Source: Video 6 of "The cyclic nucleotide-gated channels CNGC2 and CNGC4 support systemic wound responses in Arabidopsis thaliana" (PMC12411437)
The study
The authors wound one leaf or the main root of Arabidopsis plants and test, in mutants of the CNGC ion channel family, defence gene expression and calcium signals away from the wound.

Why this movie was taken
It is the root-wounding recording for the cngc20 mutant, to be compared with wild type and other mutants. The main root was crushed with tweezers. The plant expresses the calcium sensor GCaMP3 throughout (green, brighter when calcium rises; colour bar at top right runs from low to high calcium). Plants imaged this way were grown for 2 weeks on gel medium and viewed whole on a fluorescence zoom microscope. Single panel; images every 2 s, played at 14X speed; printed clock 00:00 to 04:00 (min:s). Scale bar 1000 µm. Recordings began 1 min before wounding according to the methods, but the moment of wounding on this clock is not stated.

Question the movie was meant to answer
In a plant lacking CNGC20, does calcium change in the root and leaves after the main root is wounded, and if so when and where?

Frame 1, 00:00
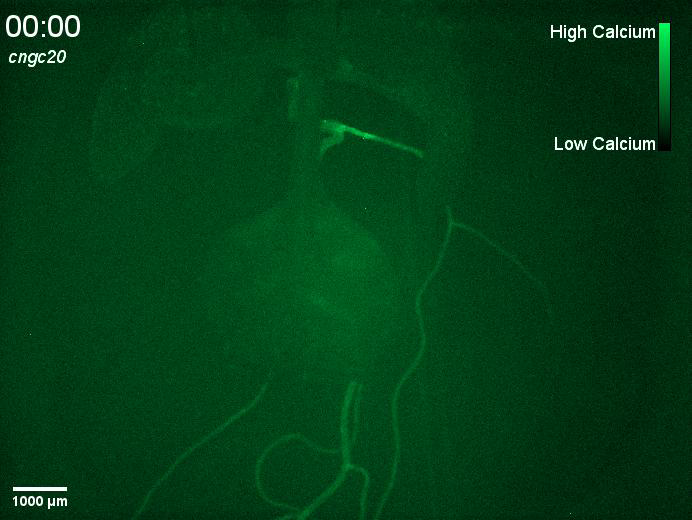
This cngc20 seedling is probably at rest, with cytosolic calcium low throughout the shoot. GCaMP3 barely lifts the leaf blades and petioles above background, and no front or vein pattern is visible. The thin roots emerging from beneath the rosette are somewhat clearer, and one short, slender structure beside a petiole is distinctly bright. It could be a root segment or a small organ with locally raised calcium, but a single-wavelength sensor also brightens with expression and tissue geometry, so one frame cannot decide.

Root and leaves are joined by continuous xylem and phloem, the route a systemic wound signal would use. In wild-type Arabidopsis, other work shows that crushed cells release glutamate and disturb vascular pressure. Glutamate receptor-like channels then help carry calcium and electrical signals along veins to distant leaves within a minute or two, where they promote jasmonate-based defence. CNGC20 is a calcium-permeable channel, closely related to CNGC19 and linked to immunity and cell death control.

Crushing the main root will test whether the signal still starts, enters the shoot and spreads through leaves without CNGC20. By the stated protocol the first minute should be before wounding, so this frame serves as the baseline.

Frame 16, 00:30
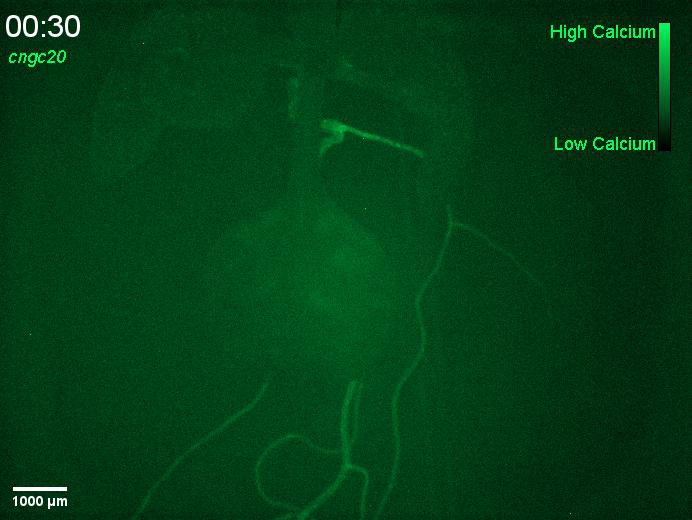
The cngc20 seedling holds its calcium steady through these 30 seconds. GCaMP3 stays faint in the leaf blades and petioles and slightly stronger in the roots. No rise starts in any root, at the root-shoot junction or along a vein, and the small brightness differences are no larger than the flicker between neighbouring images. This fits an unwounded plant, in which pumps and exchangers keep cytosolic calcium low, and it gives a stable baseline for judging a later rise.

The bright slender structure beside the petiole also keeps its shape and signal, with nothing spreading from it into adjacent tissue. That weakens the idea of a brief local calcium transient and makes high sensor expression, thin exposed tissue or autofluorescence more likely, although a sustained calcium elevation remains possible. Because no wounding can be seen yet, this quiet says nothing about whether loss of CNGC20 impairs the systemic signal.

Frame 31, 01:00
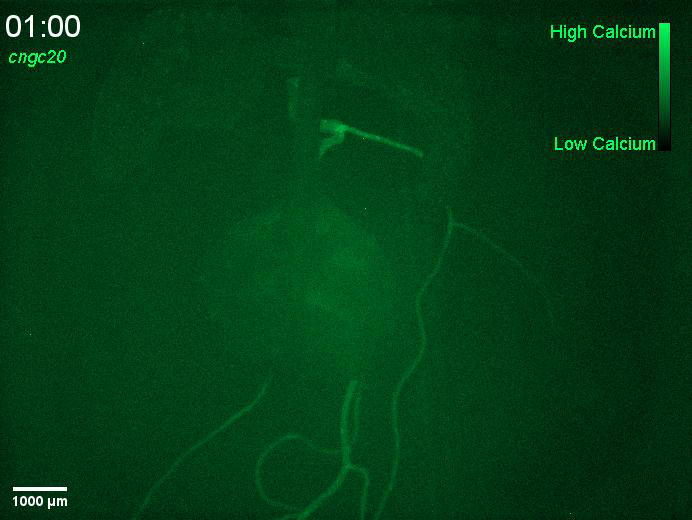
The cngc20 seedling still holds calcium at its resting level after a full minute. GCaMP3 stays faint in the leaf blades and petioles and a little stronger in the roots. No front climbs a root, crosses into the rosette or picks out a vein, and the slight fading of some leaf and petiole outlines stays within image-to-image flicker. Calcium entry and removal therefore appear balanced, so loss of CNGC20 causes no obvious spontaneous calcium waves here at this resolution.

The slender structure beside the petiole remains equally bright, which further favours a fixed source of signal over a passing calcium transient.

If the clock starts with the recording, wounding is due about now, but no root has visibly shifted or been crushed, and the injury could lie outside the view. The silence is thus still baseline rather than evidence of a failed response. A root-to-shoot signal would need some time to arrive even after a crush, so the following frames are the real test.

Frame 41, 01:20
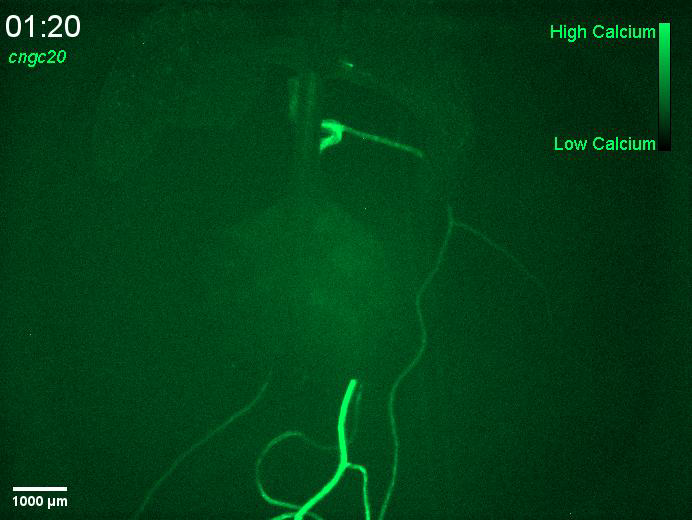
The cngc20 root has now been wounded, and its calcium signal is moving into the shoot. At about 01:04 the lower main root shifts and blurs, probably as the tweezers crush it, and GCaMP3 brightens there and at the branch point. Over the next several seconds high calcium climbs the main root to where it disappears under a leaf, at very roughly 0.4 mm/s, and stays high behind the front. The looping lateral root brightens less. The long neighbouring root also responds: from about 01:14 its lower end rises while its end nearest the rosette is still almost at rest, so the signal reaches more than the main axis. The distant root on the other side stays near baseline.

From about 01:12 the hooked end of the slender structure beside the petiole brightens, and by 01:20 it is intense. It rises before any petiole, so it is probably upper main root or hypocotyl looping out from under the petiole, with the straight shaft a thinner branch. Its steady glow before wounding was a resting signal. From about 01:18 the lower leaf's petiole rises at its rosette end, and a spot lights up where an outer leaf's petiole probably begins.

CNGC20 is thus not essential for starting the signal or for root-to-shoot passage. Glutamate, pressure changes and other channels probably drive it. Leaf blades have not yet responded.

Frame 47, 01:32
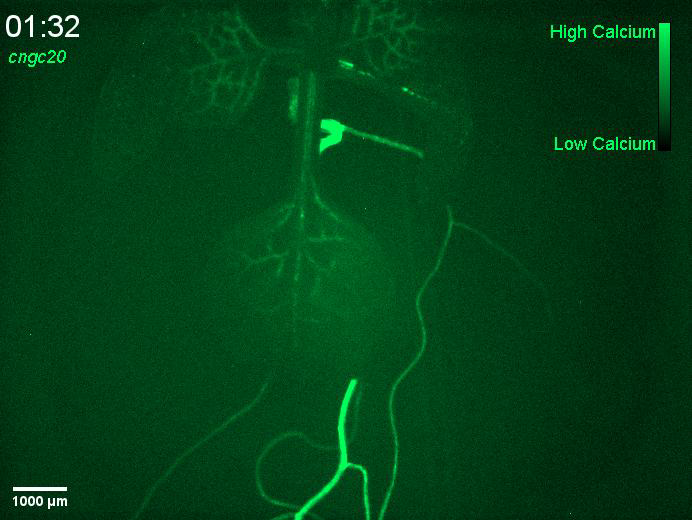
The wound signal now enters several leaves of the cngc20 plant and spreads through their veins. Calcium runs down the petiole of the lower leaf at roughly 0.7 mm/s, reaches the blade base at about 01:24, runs into the midrib by 01:26 and lights up lateral veins from 01:26 to 01:28. The midrib front covers about 2 mm in 8 s, roughly 0.25 mm/s and slowing toward the tip. Two upper leaves show branching vein networks from about 01:26 to 01:28, so the signal probably divides among the leaves at the rosette centre.

Simple diffusion would be far too slow. Other work measured vascular calcium waves at about 0.1 to 0.5 mm/s and attributed them to bulk flow of amino acids that open glutamate receptor-like channels [PMC9586480]; that probably applies here. CNGC20 is not required for this leaf invasion, though subtler changes need a wild-type comparison.

Tissue between veins is still mostly low. The hooked structure brightens further and the main root stays high, while the looped lateral root fades, suggesting that its calcium is already being cleared. The long neighbouring root keeps rising, still brightest at its lower end.

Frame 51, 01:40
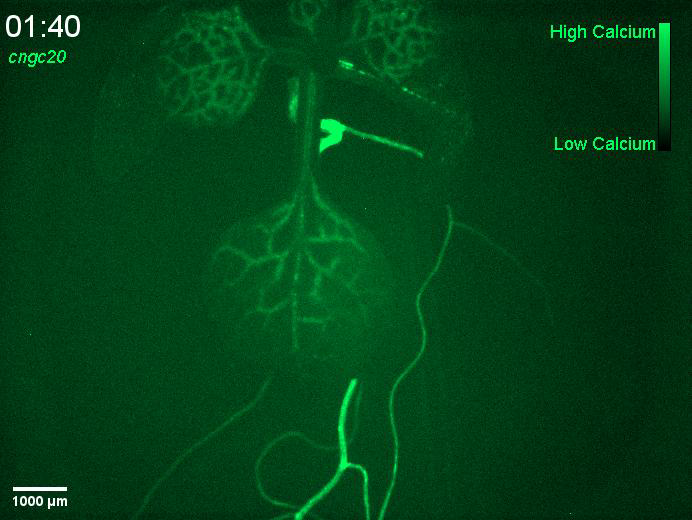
The wound signal is now spreading from the main veins into the finer vein network of the cngc20 leaves. In the lower leaf, GCaMP3 brightens along successive side branches, from the blade base toward the tip, and the lit laterals lengthen toward the margin. One outer branch gains about 0.5 mm in 8 s, well below the midrib front's speed. This slowing fits a signal dividing among narrower veins, with cell-to-cell relay or local glutamate diffusion perhaps taking over from bulk transport. One upper leaf fills in from separate branches to a nearly closed mesh, and a small central leaf shows its vein loop from about 01:34.

Tissue between veins remains much lower, so the response is still mainly vascular. Two larger, faint leaves show no clear vein network, only speckles along one petiole and edge, suggesting uneven delivery, perhaps through their vascular connections.

The main root is already recovering from below upward: by 01:40 its lower visible part has lost nearly half of its rise and its upper part about a fifth. Pumps and exchangers are probably removing calcium behind the front, in the order in which it arrived. CNGC20 is therefore dispensable for spread into minor veins, though its speed and strength still need comparison with wild type.

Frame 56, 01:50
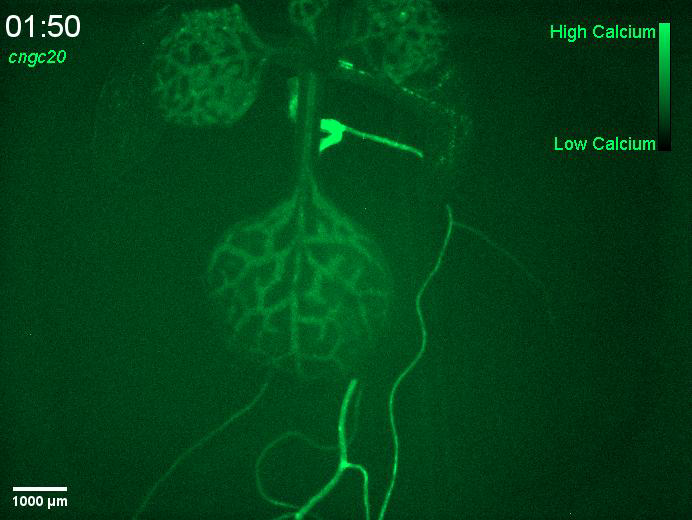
The calcium signal is completing the vein network of the cngc20 lower leaf and starting to leak sideways out of it. GCaMP3 lights the branches near the tip from about 01:44 to 01:46, and by 01:50 the laterals reach the margin and begin joining into loops. Near the blade base the veins also look wider and softer-edged, so cells flanking them, probably bundle sheath and nearby mesophyll, are now raising calcium too.

The two earlier-responding upper leaves are further along: tissue inside their mesh brightens until the veins stand out less. This base-to-tip, then vein-to-mesophyll order would fit glutamate or another signal leaving the vasculature and spreading slowly through the cell walls, with local calcium relay also possible.

The main root has lost more than half of its rise, consistent with calcium removal outpacing entry there while leaves still rise. The two large faint leaves now differ: one gains bright speckles along its petiole and edge, while the outermost leaf on the other side has barely begun. Loss of CNGC20 therefore does not confine the response to veins.

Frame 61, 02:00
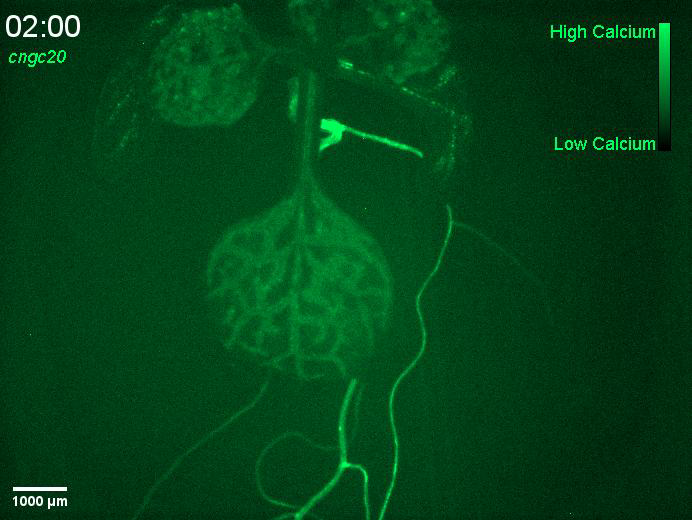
The calcium signal in the cngc20 lower leaf is now moving out of the veins into the tissue between them. GCaMP3 bands along the laterals broaden and merge, first near the blade base and across one half of the blade, while veins at the tip are still becoming clearer. The bands gain very roughly 50 to 100 µm per side in 10 s, far slower than the midrib front. Over such short distances, diffusion of glutamate through the cell walls is plausible, perhaps with relay between mesophyll cells. Narrow strips beside the basal midrib stay low, so nearness to a vein alone does not set the response.

The upper leaf that responded earlier has lost most of its mesh and is now almost evenly speckled, probably because its mesophyll has caught up while its veins recover. The large faint leaves gain more elongated speckles from about 01:54, supporting a late, patchy response. Calcium in the main root keeps falling slightly. Mesophyll recruitment therefore does not require CNGC20.

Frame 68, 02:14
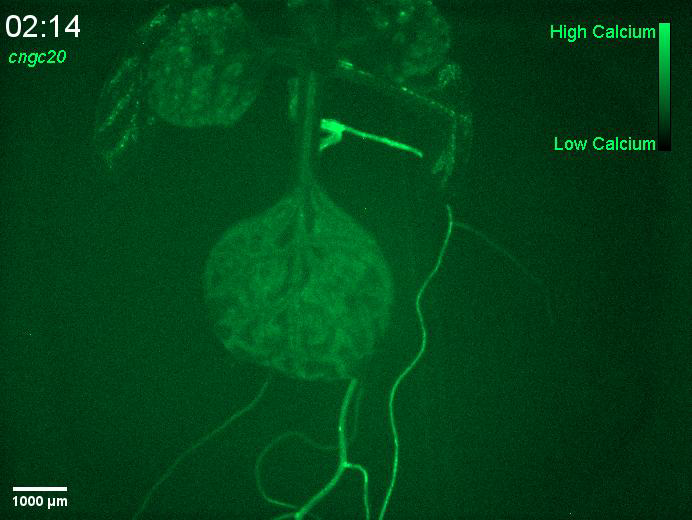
The calcium wave in the cngc20 lower leaf has now recruited most of the mesophyll, and the veins that carried it in are recovering first. GCaMP3 bands merge across the basal and middle blade by about 02:08. By 02:14 lateral veins at the base have lost about a third of their rise and those near the tip only about a sixth, while the tissue between them keeps gaining, so patches of mesophyll in the middle blade now match or outshine the veins. Both recruitment and recovery thus proceed from base to tip. Pumps and exchangers have probably had longest to clear calcium in the earliest-responding vein cells, while mesophyll entry continues, although mesophyll also holds more sensor-bearing tissue. The dark strips flanking the basal midrib are different: they have not yet been recruited.

The earlier-responding upper leaf shows a similar reversal, with brighter patches between darker lines. The outer leaf edges gain strong elongated speckles from about 02:04, so the faint leaves respond late rather than being excluded. The hooked structure starts to dim just as its straight shaft and the long neighbouring root reach their highest signal. Loss of CNGC20 therefore prevents neither broad mesophyll recruitment nor the start of vein recovery.

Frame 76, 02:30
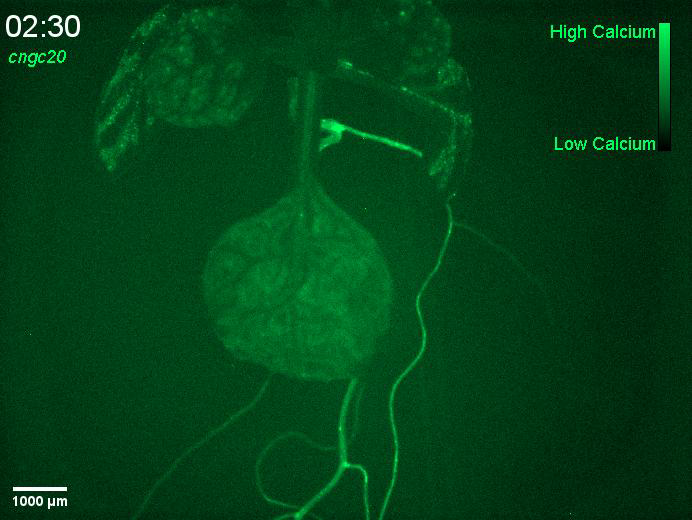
The cngc20 lower leaf is finishing mesophyll recruitment while calcium recovery follows along the veins. GCaMP3 bands near the tip merge into a fairly even glow by about 02:22 to 02:24, and by 02:30 dark lateral veins stand out against brighter tissue across the basal and middle blade. The low strips beside the basal midrib also fill in by the end, with a few bright spots, so those cells were slow rather than unresponsive. They may have received less of the signal or reached threshold later.

The upper leaf that responded early now dims overall, keeping only faint patches between its veins, which suggests its mesophyll is recovering too. Meanwhile the outermost leaf beside it strengthens its elongated speckles out to the edge. Leaves of one plant are therefore in different phases, probably reflecting different vascular delivery times. The main root declines only slightly, but the hooked structure has now lost about a third of its rise. Without CNGC20, calcium clearance still proceeds, presumably through pumps and exchangers.

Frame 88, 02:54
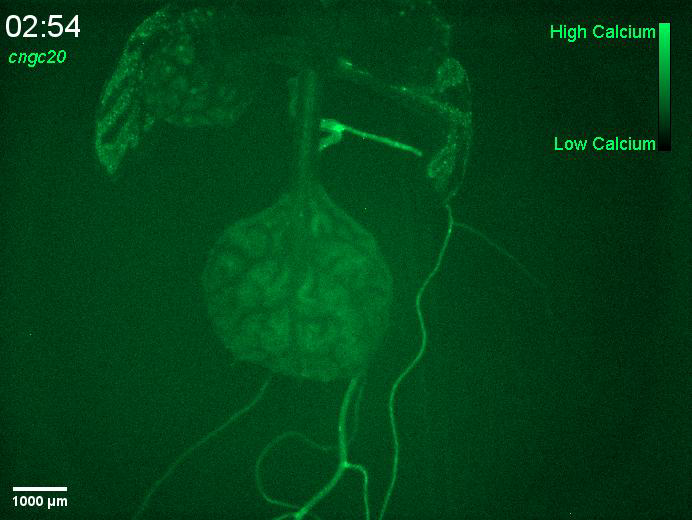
The cngc20 lower leaf is now clearing calcium outward from its veins, in the same order that the wave recruited its tissue. The low-calcium lines along laterals and midrib widen into soft bands between about 02:38 and 02:54, leaving GCaMP3 signal in rounded islands of mesophyll farthest from the veins. The reversal also reaches the distal blade, though its outer rim stays more even. A later start alone does not explain the islands. Vein cells spent about 55 s above half of their peak, whereas tissue 120 to 180 µm away has already been above half for about a minute and remains near its peak. Mesophyll probably clears calcium more slowly or keeps receiving the signal for longer.

The outermost upper leaves rise to a plateau: their speckles multiply and merge into nearly continuous patches between dark stripes by 02:46 to 02:54, perhaps mesophyll between veins. The early upper leaf beside them keeps fading, so the phase difference between leaves persists. The main root remains above its baseline and declines only slightly, while the hooked structure is down to about half of its rise. Loss of CNGC20 therefore leaves orderly recovery intact, though its rate needs comparison with wild type.

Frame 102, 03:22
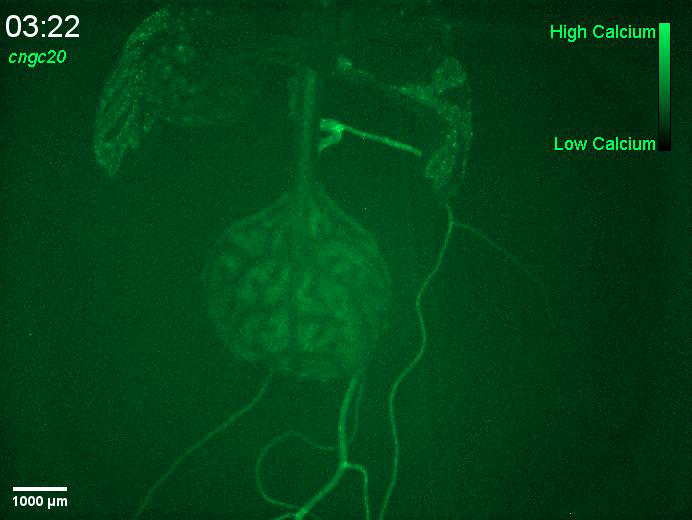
The cngc20 lower leaf keeps clearing calcium, and its remaining signal contracts into mesophyll islands far from the veins. The low-calcium bands along midrib and laterals widen and sharpen, and the outer rim, even at 02:54, fades and loses definition by about 03:08 to 03:22. The rim's recovery may reflect the marginal vein loops, which would place edge cells close to a vein. The change is gradual with no second front, as expected if the wound signal is spent and pumps and exchangers are restoring the gradient.

The early upper leaf is almost back to background, keeping only scattered spots. The outermost leaf beside it has passed its peak: its merged patches dim from about 03:00 and then break up. On the opposite side of the rosette, the late leaf's patches stay bright and look more filled in, so leaves remain out of phase. The main root fades slightly. The long neighbouring root and the hooked structure fade more clearly, each keeping only about a third of its rise. Without CNGC20, late-responding tissue can therefore also begin recovery.

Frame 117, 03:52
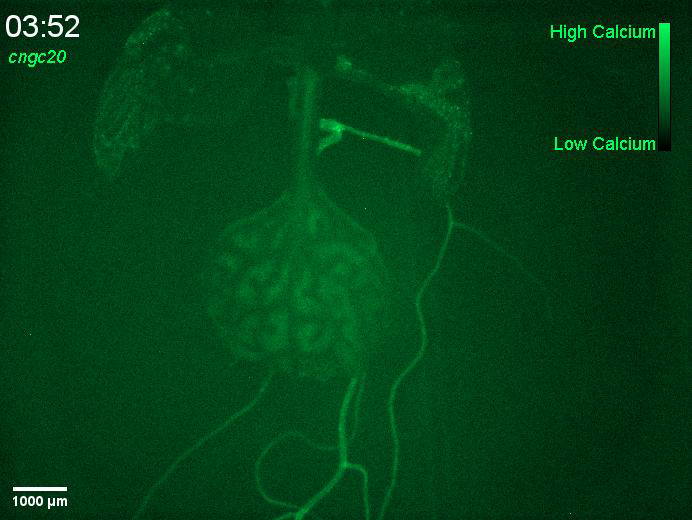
Calcium is now falling in every leaf blade of the cngc20 shoot, but at different rates. The late leaf opposite the early-responding one has joined in: the patches in its outer lobes fade to a fine speckle by 03:52, while its part next to the petiole stays bright, so the leaf as a whole still keeps about two thirds of its peak rise. The outermost leaf on the other side has fallen to about half, and the early upper leaf to about a tenth.

In the lower leaf, the mesophyll islands thin gradually and the rim sinks further, but GCaMP3 there keeps about 40% of its peak rise nearly three minutes after the crush. This slow tail probably reflects pumps and exchangers working against some residual entry. Bleaching is an unlikely main cause, because the signal was steady for the minute before wounding and the earliest leaf has settled at, not below, its starting level. The petiole of the lower leaf hardly declines near the rosette, perhaps because signal still arrives there.

Calcium in the main root has nearly levelled off above baseline, perhaps sustained by leakage from damaged cells. No second wave crosses a leaf. Without CNGC20, the response declines in all visible blades, though it has not fully ended.

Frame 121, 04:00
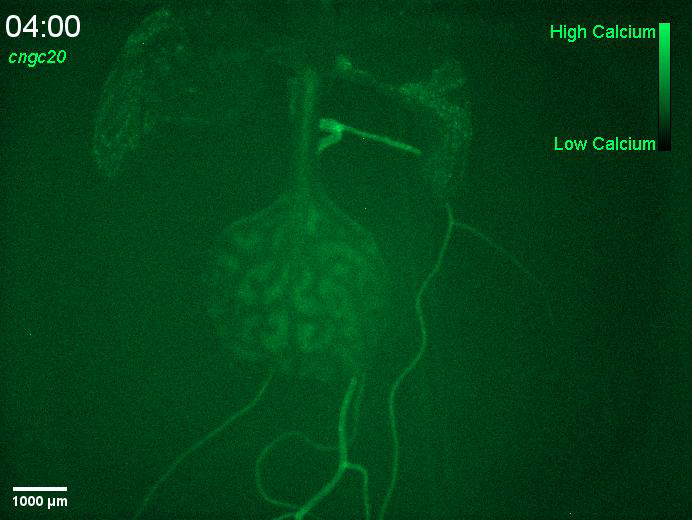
The cngc20 plant does not visibly change in these last 8 seconds. GCaMP3 still marks faint mesophyll islands between low-calcium veins in the lower leaf, the outer leaves keep their speckle, and the main root and hooked structure hold steady. Small brightness differences stay within image-to-image flicker. Calcium removal is therefore now slow, and the recording ends before the lower leaf, the two outer leaves and the main root return to their pre-wound level, so the full duration of the response remains unknown.

Over the whole movie, this plant answers the question with a yes: calcium rose in the main root at about 01:04, reached leaf veins within about 20 to 25 seconds, spread into mesophyll, then declined. CNGC20 is thus not strictly required for systemic signalling after root wounding, perhaps because glutamate receptor-like channels or related CNGCs such as CNGC19 suffice. One mutant plant cannot exclude a change in speed, strength or duration relative to wild type.

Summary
Crushing the main root of this cngc20 seedling sends a calcium signal into the shoot. For the first minute GCaMP3 stays low and steady. At about 01:04 the lower main root shifts, probably as it is crushed, and calcium climbs it at roughly 0.4 mm/s. The signal reaches the lower leaf's blade base at about 01:24 and spreads from midrib to lateral veins by 01:32. Transport this fast probably relies on flow in the vasculature; other work implicates bulk flow of amino acids and glutamate receptor-like channels [PMC9586480].

From about 01:50 the signal leaves the veins more slowly, as diffusion or cell-to-cell relay might allow, and most of the lower leaf's mesophyll has responded by 02:14 to 02:30. Veins recover first, so the remaining signal shrinks into mesophyll islands by 03:22. Two upper leaves peak early, at about 01:46 to 01:56, and are almost back to rest by the end. The outermost leaves peak last, at about 02:50 to 03:06. By 04:00 calcium is declining or level everywhere, but the lower leaf, the outer leaves and the main root remain above baseline.

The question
Yes, calcium changes in both root and leaves without CNGC20. It rises in the main root at about 01:04, in leaf veins from about 01:24 to 01:28, and in mesophyll from about 01:50. The movie answers whether, when and where clearly for this plant. The 00:00 frame gives the baseline, 01:20 the root response, 02:00 the veins and first mesophyll spread, 02:54 recovery beside veins with late outer leaves, and 04:00 the incomplete return. It only partly addresses CNGC20's role. The paper's wild-type root-wounding recordings show the same order, veins then mesophyll. In the whole-plant one, the first leaf veins light about 14 to 18 s after the root moves, against 20 to 24 s here, and two leaf blades stay above half of their peak for 50 to 58 s, against 44, 64 and 112 s in three leaves here. With one plant each, and different leaves and distances, this shows no clear defect and cannot exclude a modest one. The exact crush time is inferred from root movement.

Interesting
The long root beside the main root responds slowly and from its lower end. That end is already rising by 01:14, half-rise comes about 20 s later at its end nearest the rosette, and the signal peaks at about 02:10 to 02:24, while its thin side branch stays dim. The signal therefore travels toward the shoot at very roughly 0.3 mm/s, not back down from it. How it enters this root is outside the view; it may join the crushed root or have been hurt itself. Imaging the whole root system would test this.

Leaves respond out of phase, with the outermost leaves lagging by tens of seconds. Vascular connections or leaf age could set the delay. I am confident of the lag, not the cause. Numbering leaves by age and mapping their vascular connections across many plants would test it.

Mesophyll islands far from veins keep high calcium longest. Tissue 60 to 180 µm from a vein starts about 20 s later than the veins but halves 60 to 80 s later, so a late start is not enough; it probably clears calcium more slowly or receives the signal for longer. Overlap of vein and mesophyll signal could distort the numbers. A ratiometric sensor at cell resolution, with transient duration measured against distance from the vein, would separate these.

